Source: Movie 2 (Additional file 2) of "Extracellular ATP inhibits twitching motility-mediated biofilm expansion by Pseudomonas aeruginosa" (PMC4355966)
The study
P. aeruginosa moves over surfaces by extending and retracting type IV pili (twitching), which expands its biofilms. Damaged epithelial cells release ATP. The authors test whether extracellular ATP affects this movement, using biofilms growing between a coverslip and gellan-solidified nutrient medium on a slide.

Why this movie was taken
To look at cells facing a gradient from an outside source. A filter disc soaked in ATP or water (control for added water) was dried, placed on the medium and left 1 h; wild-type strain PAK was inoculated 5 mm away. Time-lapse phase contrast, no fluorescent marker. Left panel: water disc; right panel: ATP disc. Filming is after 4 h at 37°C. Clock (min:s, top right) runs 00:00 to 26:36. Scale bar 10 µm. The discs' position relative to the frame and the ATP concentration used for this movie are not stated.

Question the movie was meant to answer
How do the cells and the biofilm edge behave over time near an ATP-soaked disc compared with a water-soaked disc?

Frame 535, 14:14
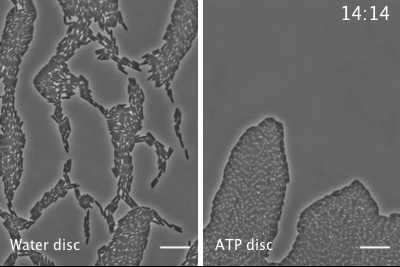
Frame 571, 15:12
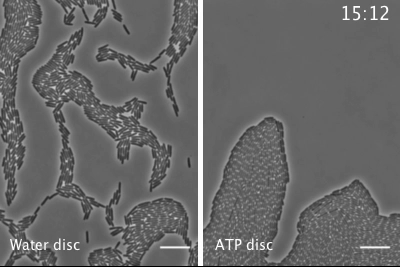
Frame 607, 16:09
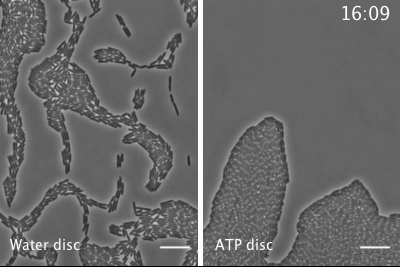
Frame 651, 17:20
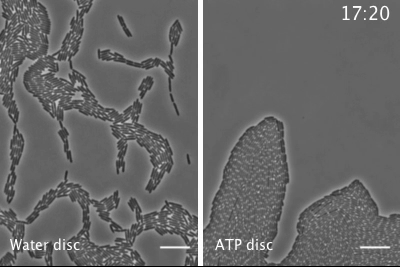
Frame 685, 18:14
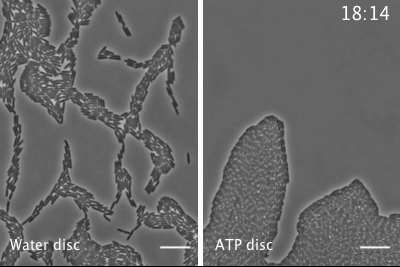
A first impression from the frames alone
Mesh nodes stay in place while their cells and links are replaced. The sheets show the right-hand junction within about 1-2 µm of the same spot from about 14:14 to 26:36. In that time the diagonal stream breaks, reverses and reforms, the outer column leaves, and the lower branches detach and re-dock. The foot of the left column likewise returns repeatedly to nearly the same place from about 10:00, after many breaks. The notes follow the link swaps but not this positional memory. Nodes held only by cell-cell contact and opposed pulls should drift when their partners change. Persistence suggests that the substrate holds the pattern, probably furrow crossings or deposited matrix; furrow guidance is known in these biofilms. A force balance that happens to be stable is the alternative.

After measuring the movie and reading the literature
Bacterial trails stay put as cells change
Behind the front of one spreading Pseudomonas biofilm, the picture inside the trail junctions changes within seconds to half a minute, yet one of the two junctions examined and its trails stay within about one to two micrometres for twelve minutes; whether the ground or the neighbouring cells hold them there is not settled by the movie.

Behind the advancing rafts of a P. aeruginosa biofilm, cells run in a mesh of narrow streams. The first reader thought the mesh's junctions keep their place while cells and links are exchanged, and that the ground must hold the pattern.

What cannot be shown comes first. No gel topography, matrix stain or DNase treatment exists here, and the two tests that the movie allows do not settle the cause. When a link emptied and refilled (24 events), cells came back a median 0.6 µm from the old line, but a straight line between the surviving ends predicts the refill about as well: where the predictions differ, the old line wins 7 and the straight line 5. Free stream ends entered crossed rather than virgin ground in 30 events against 5, or 16 against 3 place-time clusters. Yet this shrinks to 8 against 3 when cells on the virgin side are as near or nearer. Reaching for neighbours may explain much of the bias. No mark is visible in vacated ground, though compression would hide one, and ground visited early is not over-represented in the later mesh.

The observation itself holds for one of two nodes. From 14:14 on, a branch point lies within 2 µm of the left column's foot in 84% of frames, more than for any of 200 random points on the network. The right junction is within 2 µm in only half the frames and its centre is sometimes empty. There the trails are roughly fixed and the branch point slides. The links keep their lines with an SD of 0.3-0.6 µm. The picture inside both nodes is largely replaced in 10-30 s, while a resting cell and the stalled ATP raft stay unchanged. Cells were not followed singly. Drift was under 0.5 px wherever registration worked; two of six checks failed.

In the one other movie, the untreated mesh also persists and its free ends favour visited ground, 241 against 55 events without neighbour matching; at 2.5 and 5 mM ATP the pattern decorrelates. Speeds were not matched.

Trail following in ploughed furrows is established for this assay. The source paper says cells flow through and maintain the lattice and invokes eDNA and furrows; its five figures do not plot trails over time. The review PMC4306409 describes furrows made by rafts and followed by later cells, and moulded furrows steer the cells. So a track in the ground is the likeliest cause, about 70%, mainly on that published work. What remains new is only how tightly one junction is kept.

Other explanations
1. Force balance and reach of pili or contacts to neighbouring cells, no mark needed: about 25% as sole cause. For: the chord predicts refills about as well as the old line (12 separable events, 7 v 5), and the tip bias weakens to 8 v 3 when the neighbours are not nearer on the visited side. Against: remaining bias in the same direction, 3 v 0 with no neighbours, and persistence of the left foot while arms come and go; the neighbours themselves lie on old trails, so the two causes are entangled.
2. Marks in the gel from before the cells: about 4%. Streams already present at f1 leave this open; no pattern was noticed ahead of the front, but compression limits the view.
3. Still cells or imaging artefact: about 1%. Node images decorrelate in 10-30 s while a still cell does not.

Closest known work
Nearest: PMC4306409 (passages read), review: rafts proposed to create a trail that ensuing cells preferentially follow (Semmler), furrow network under the lattice shown by AFM, furrows followed and refined. Same idea and assay; left as new here is only the measured tightness of one node and its links against local image turnover.
PMC5253354 (passages read): PAK directed along moulded furrows; artificial furrows.
PMC4881031 (passages read): Myxococcus xanthus forges furrows matching the cell pattern, deeper where traffic is higher; other species.
PMC10259483 (passages read): matrix trails left by twitching P. aeruginosa on hydrogels, cites Psl trails; the matrix alternative.
PMC3710876, tried for the group's eDNA self-organisation paper, is not in the open collection.

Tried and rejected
Refill on the old line as proof of ground memory: dropped after the chord test (7 v 5 of 12 separable events). Mirror-side bias as proof: weakened after matching for neighbours (8 v 3). Visible mark in vacated ground: none, uninformative. Early-visit map as predictor: 73% v 70%, no enrichment. Visited/virgin entry ratios: confounded by geometry. Any branch point within 8 µm: too lenient, replaced by distances with a network null. A check was a syntax error.

